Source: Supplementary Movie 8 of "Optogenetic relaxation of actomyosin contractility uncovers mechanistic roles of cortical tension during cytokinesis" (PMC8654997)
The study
The authors build OptoMYPT, in which blue light is meant to bring a fragment of the myosin phosphatase subunit MYPT1 (MYPT169), with the cell's own phosphatase PP1c, to the plasma membrane. They test it in cultured cells and in Xenopus laevis embryos.

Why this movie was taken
It is part of the test in embryos. Cell-cell junctions at the animal pole of gastrula embryos (stage 12) were cut with a 365 nm laser at t = 0. Three panels show the plasma membrane in mEGFP (white). Left, Control: SspB-mScarlet-I with the light-sensitive membrane anchor Stargazin-mEGFP-iLID. Middle, OptoMYPT-no translocation: SspB-mScarlet-I-MYPT169 with mEGFP-KRasCT, a membrane marker that cannot recruit it. Right, OptoMYPT: SspB-mScarlet-I-MYPT169 with Stargazin-mEGFP-iLID. Embryos had 20 min of blue light beforehand, and imaging used blue light too. Frames are about 3.08 s apart; the printed clock (min:s) runs from -00:16 to 00:43. Scale bar 20 µm.

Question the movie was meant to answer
What happens to a cell-cell junction and its surroundings after the laser cut, and does it differ between the three conditions?

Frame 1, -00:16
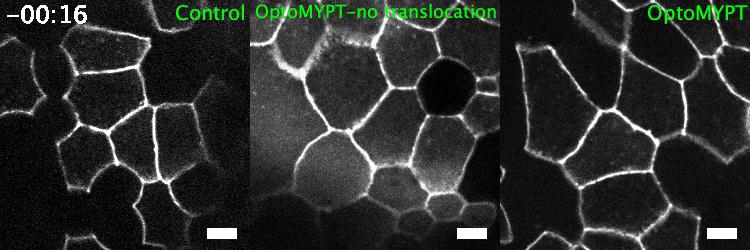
The outer epithelium of the gastrula's animal pole is a sheet of polygonal cells held together by cadherin-based adherens junctions. Along each junction, cortical actin and myosin II pull on the vertices, and neighbouring junctions pull back. Myosin contracts when its regulatory light chain is phosphorylated, and the MYPT1–PP1c phosphatase reverses this. Recruiting MYPT169 to the membrane should therefore lower cortical tension. Cutting a junction removes its resistance, so the speed at which its two ends move apart, set against local drag, reports the tension it carried.

Before the cut, all three sheets are intact: membrane mEGFP runs continuously along the junctions, which meet mostly at three-way vertices. Many junctions are nearly straight, as expected for edges under tension, but shape alone cannot measure it, and no condition looks obviously slack. Expression is mosaic, so the dark areas are probably cells with little or no marker rather than gaps; one such cell in the no-translocation sheet is outlined by its labelled neighbours. The frayed borders of the enlarged cell probably slope through the focal plane.

After 20 min of blue light, MYPT169 should already be at the membrane only in OptoMYPT cells, though mScarlet-I is not shown to confirm this.

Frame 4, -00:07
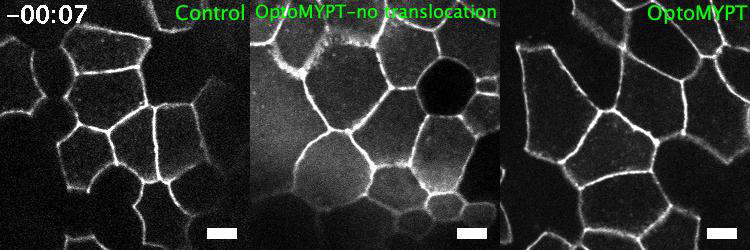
The three epithelia stay in mechanical balance in the last seconds before the cut. Over these 9 s the vertices hold their positions relative to their neighbours, and the mEGFP-labelled junctions stay continuous without visibly shortening, lengthening or buckling. The slight flicker along some borders is no larger than the difference between neighbouring frames.

This stillness means the pulls at each vertex nearly cancel, but says nothing about how strong they are: a sheet with low myosin activity can sit as quietly as a taut one. The OptoMYPT cells show no ongoing relaxation, so if recruited MYPT169–PP1c has lowered their tension, the sheet has probably settled into a new balance during the 20 min of light. Gastrula cells do rearrange, but typically over minutes. Fast vertex movement after time zero can therefore be attributed to the cut rather than to drift already under way.

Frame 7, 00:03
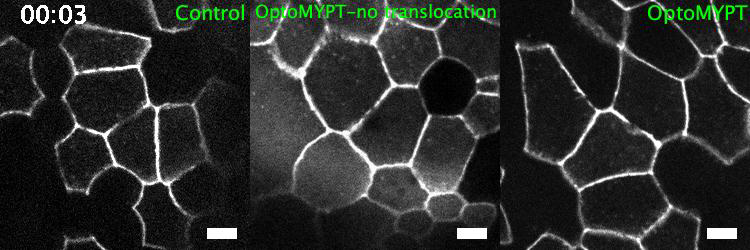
The laser has severed the marked junction in each sheet, and all three epithelia recoil: neighbouring junctions, no longer opposed, pull the cut junction's end vertices apart. In the 00:00 frame the opening is about 3 µm in every condition, so this first step does not separate OptoMYPT cells from the controls. The difference appears over the next 3 s: separation reaches about 4 µm in Control and 4.5 µm in no-translocation cells, while OptoMYPT cells stay near 3 µm. This fits recruited MYPT169–PP1c having lowered myosin-driven tension, but the gap is small, and one junction per condition, differing in length and geometry, cannot prove it.

The mEGFP line loses a segment at once in Control and OptoMYPT; along the no-translocation cut it is still continuous at 00:00, and at 00:03 faint membrane bridges it. Some of this loss is probably bleaching, so vertex movement is the better evidence that the load-bearing actomyosin has failed. In all three sheets the two cells flanking the cut already broaden, their joint apical area rising by about 7–11%, so their apical cortex has probably lost tension too. Cells farther away hardly shift, so the release is still mostly local.

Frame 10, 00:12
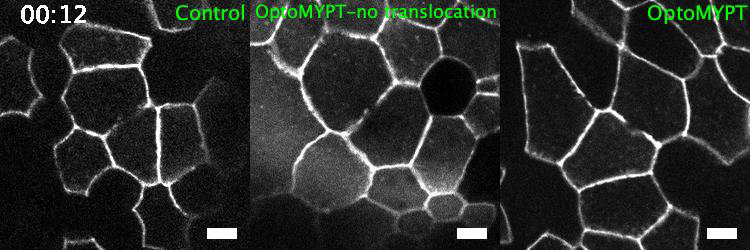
The fast recoil has given way to slower creep, as expected once the quickest elastic release is over and cytoplasm and cortex resist further movement. The conditions now diverge: over these 9 s the end vertices part by nearly another 4 µm in the no-translocation epithelium, about 2 µm in Control and less than 1 µm in OptoMYPT. Slower opening in the cells that recruit MYPT169 fits a weaker driving tension, though higher resistance would look similar. The flanking cells also keep widening, to roughly 20%, 16% and 12% above their starting area in Control, no-translocation and OptoMYPT. In other gastrula-stage frog epithelia the medial-apical actomyosin stores tension of its own, and cutting it makes the cell surface expand [PMC6424563], so the laser has probably weakened this network too.

The faint mEGFP bridge across the no-translocation cut is lost by about 00:09, leaving labelled stumps on either side of a dark gap. The diffuse mEGFP inside its two flanking cells has fallen by about a third since before the cut, while their labelled neighbours do not dim comparably. Stretching or sinking of the apical surface, or leakage through the wound, could each cause this, so sealing is uncertain even though neither cell collapses. No junctional line has been rebuilt.

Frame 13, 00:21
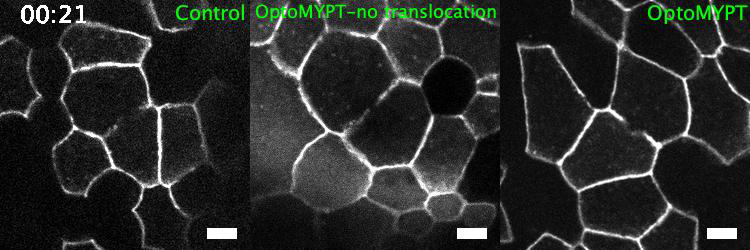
All three epithelia are still creeping open, at different rates. The no-translocation end vertex nearer the unlabelled cell moves outward by about another 3 µm, in small steps over every frame, and the opposite vertex by only about 1 µm. The load is therefore being taken up unevenly, probably because neighbouring junctions pull harder or resist less on the faster side. Control opens by about another 1.5 µm, slowing from the previous 9 s, and OptoMYPT by about 1 µm at a nearly steady pace. The flanking cells go on widening in every sheet, reaching about 18% above their starting area even in OptoMYPT, so the forces have not yet rebalanced.

The surviving mEGFP stump beside the slower no-translocation vertex grows fainter, broader and more granular, and a Control stump turns granular too. The severed membrane is probably losing tautness and folding or tilting, though some could be leaving focus. Diffuse mEGFP in the no-translocation flanking cells keeps falling, to little more than half its starting level. No condition shows a clear rebuilt junction or contractile ring by 21 s. Wound-type actomyosin assembly often takes tens of seconds or longer in frog epithelia, and membrane mEGFP would not report it directly.

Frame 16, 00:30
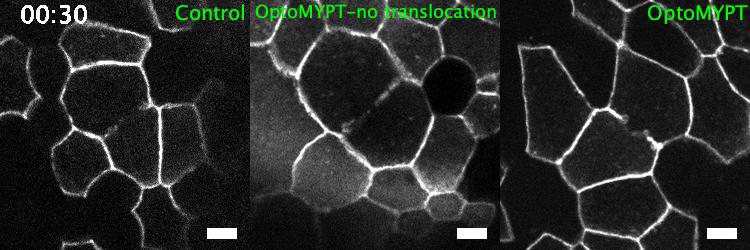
Recoil along the cut is fading in Control, whose end vertices part by less than 1 µm over these 9 s, so neighbouring junctions and residual resistance are approaching a balance along that axis. OptoMYPT vertices keep parting by about 1 µm, much as in the previous 9 s: their opening has been smaller but has not levelled off. In the no-translocation sheet, the vertex nearer the unlabelled cell creeps outward by roughly another 2 µm. Because Control, which also recruits no MYPT169, creeps much less by now, this late movement probably reflects local geometry or the extent of damage and should not be read as a tension difference. The flanking cells still widen in all three sheets, adding about 5% of their starting area, so the apical surface is still yielding.

In the no-translocation cells, the stump beside the slower vertex breaks into faint puncta and a small curled patch, almost separate from the vertex, and the opposite stump turns beaded. Unsupported membrane is probably folding or vesiculating, though tilt out of focus could add to this. The OptoMYPT stumps also end in small knobs or hooks by 00:30, so this remodelling does not require a large opening. No continuous mEGFP line has re-formed across the gaps.

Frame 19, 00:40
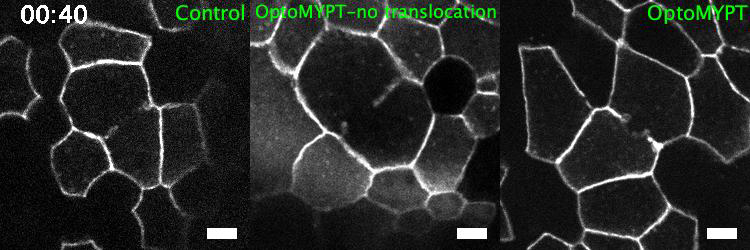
The end vertices are settling, but the wounded cells are not yet at rest. The no-translocation vertex nearer the unlabelled cell moves less than 1 µm in these 9 s, as do the Control and OptoMYPT ends, so recoil along the cut axis is nearly spent. The pair of cells flanking each cut nevertheless widens by another 4–5% of its starting area, almost as much as in the previous 9 s, and some outer borders still shift outward. Neighbours are therefore still stretching a weakened apical surface, or that surface is relaxing under a steady pull; full mechanical balance has not been reached.

The severed membrane also keeps changing. In the no-translocation cells, the scattered puncta disappear by 00:36, and the curled patch condenses into a small knob beside the outer border, so the end vertex there can no longer be placed exactly. The opposite stump ends bluntly and stays about the same length. Cortex or membrane tension may be gathering the loose membrane, though internalisation or movement out of focus could also remove the puncta. Control keeps short stumps, and the OptoMYPT stumps keep their curled knobs. No mEGFP line re-forms across the cuts, but this does not show whether the individual cells have resealed.

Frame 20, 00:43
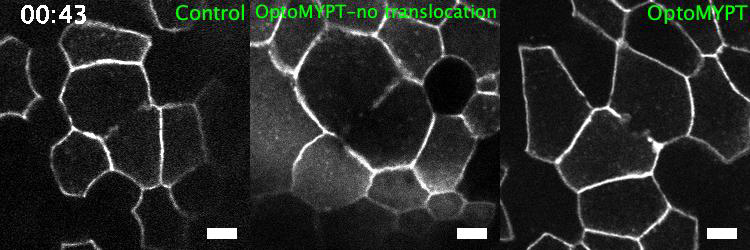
The end vertices barely move in the last 3 s, but the flanking cells are still widening by about 1% in Control and OptoMYPT, so the movie ends before the sheets have fully settled. In the no-translocation cells, visible membrane is lost at one end of the severed junction: the mEGFP knob all but vanishes within one frame, and the adjoining border goes dark over several micrometres where the cut junction joined it. The neighbouring three-way vertex and the remaining border do not spring apart, so this border has probably not ruptured. More likely, its membrane has tilted or sunk out of focus as the apical surface changes shape, and with no later frame its persistence is unknown. The opposite stump remains.

Control and OptoMYPT stumps are essentially unchanged, and no junction has re-formed. OptoMYPT has opened least, by nearly 7 µm against nearly 9 µm in Control. Because no-translocation cells also express MYPT169 yet recoiled strongly, the comparison favours membrane recruitment, rather than expression alone, as what lowers tension, though these are single examples.

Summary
Junctional actomyosin holds each gastrula vertex in a balance of opposing pulls, and cutting one junction unbalances its two ends. From -00:16 to the cut, all three epithelia stayed in balance. The 00:00 frame shows about 3 µm of opening in every condition. The conditions then diverged: by 00:12 the ends had parted by about 6 µm in Control and 8 µm in no-translocation cells, but only about 4 µm in OptoMYPT cells. This fits release of stored tension against viscous drag, with less tension driving the opening where MYPT169–PP1c is recruited and, presumably, dephosphorylates myosin light chain.

Control opening slowed and nearly levelled off after 00:30, while OptoMYPT kept creeping by about 1 µm every 9 s until 00:30 and more slowly afterwards. One no-translocation vertex crept far outward until about 00:30. The two cells flanking each cut widened to the end in all three conditions, so full balance was not reached. Meanwhile, membrane left at the cuts curled, became beaded or disappeared from view. No continuous mEGFP line re-formed. This leaves resealing of individual cells unresolved, because membrane mEGFP does not report actin repair or barrier integrity.

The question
After the cut, the junction's end vertices recoil quickly, then creep apart as the surrounding borders shift outward and the flanking cells widen. OptoMYPT opens less than both controls; 00:00 against 00:12 shows this best, because the first frame is alike in all three. By 00:43 the gaps persist, with openings of nearly 9 µm in Control and 7 µm in OptoMYPT, and more in no-translocation cells. The movie answers partly. The difference fits lower tension after membrane recruitment of MYPT169. However, it shows one junction per condition, differing in length and geometry, and neither recruitment nor myosin activity. Drag could also differ. The 3 s interval poorly resolves initial velocity, so repeated, faster measurements are needed.

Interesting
First, the cells flanking the cut broaden apically in all three conditions: by 00:40 the pair covers about 35% more area in Control, 33% in no-translocation and 26% in OptoMYPT cells. Laser damage may have weakened their medial-apical network, which stores tension of its own in gastrula-stage frog epithelium [PMC6424563]; the two cells may have joined; or neighbours may contract, since wounding at gastrula stages can trigger calcium and F-actin waves in them [PMC10918254]. I am sure of the broadening but not the cause. Injecting a dye into one flanking cell, with calcium and apical F-actin imaging, would separate these.

Second, in the no-translocation cells alone, diffuse mEGFP in the two flanking cells falls to about half by 00:30, while labelled neighbours do not dim comparably. Leakage, stretching, or sinking of the surface out of focus could explain this. The loss is clear, its cause unknown; a dye in the medium and z-stacks would test it. This cut also opens asymmetrically, so damage may have been greater here, which makes it an imperfect control.

Third, OptoMYPT opens less at first but creeps almost steadily until 00:30, while Control decelerates. Lower tension alone, with stiffness and drag unchanged, should shrink the curve without changing its time course, so recruited phosphatase may also alter cortical viscoelasticity. I am moderately sure of the curves and unsure of the cause, with one cut each. Fitting many faster recoils for both amplitude and relaxation time would show whether the difference is real.

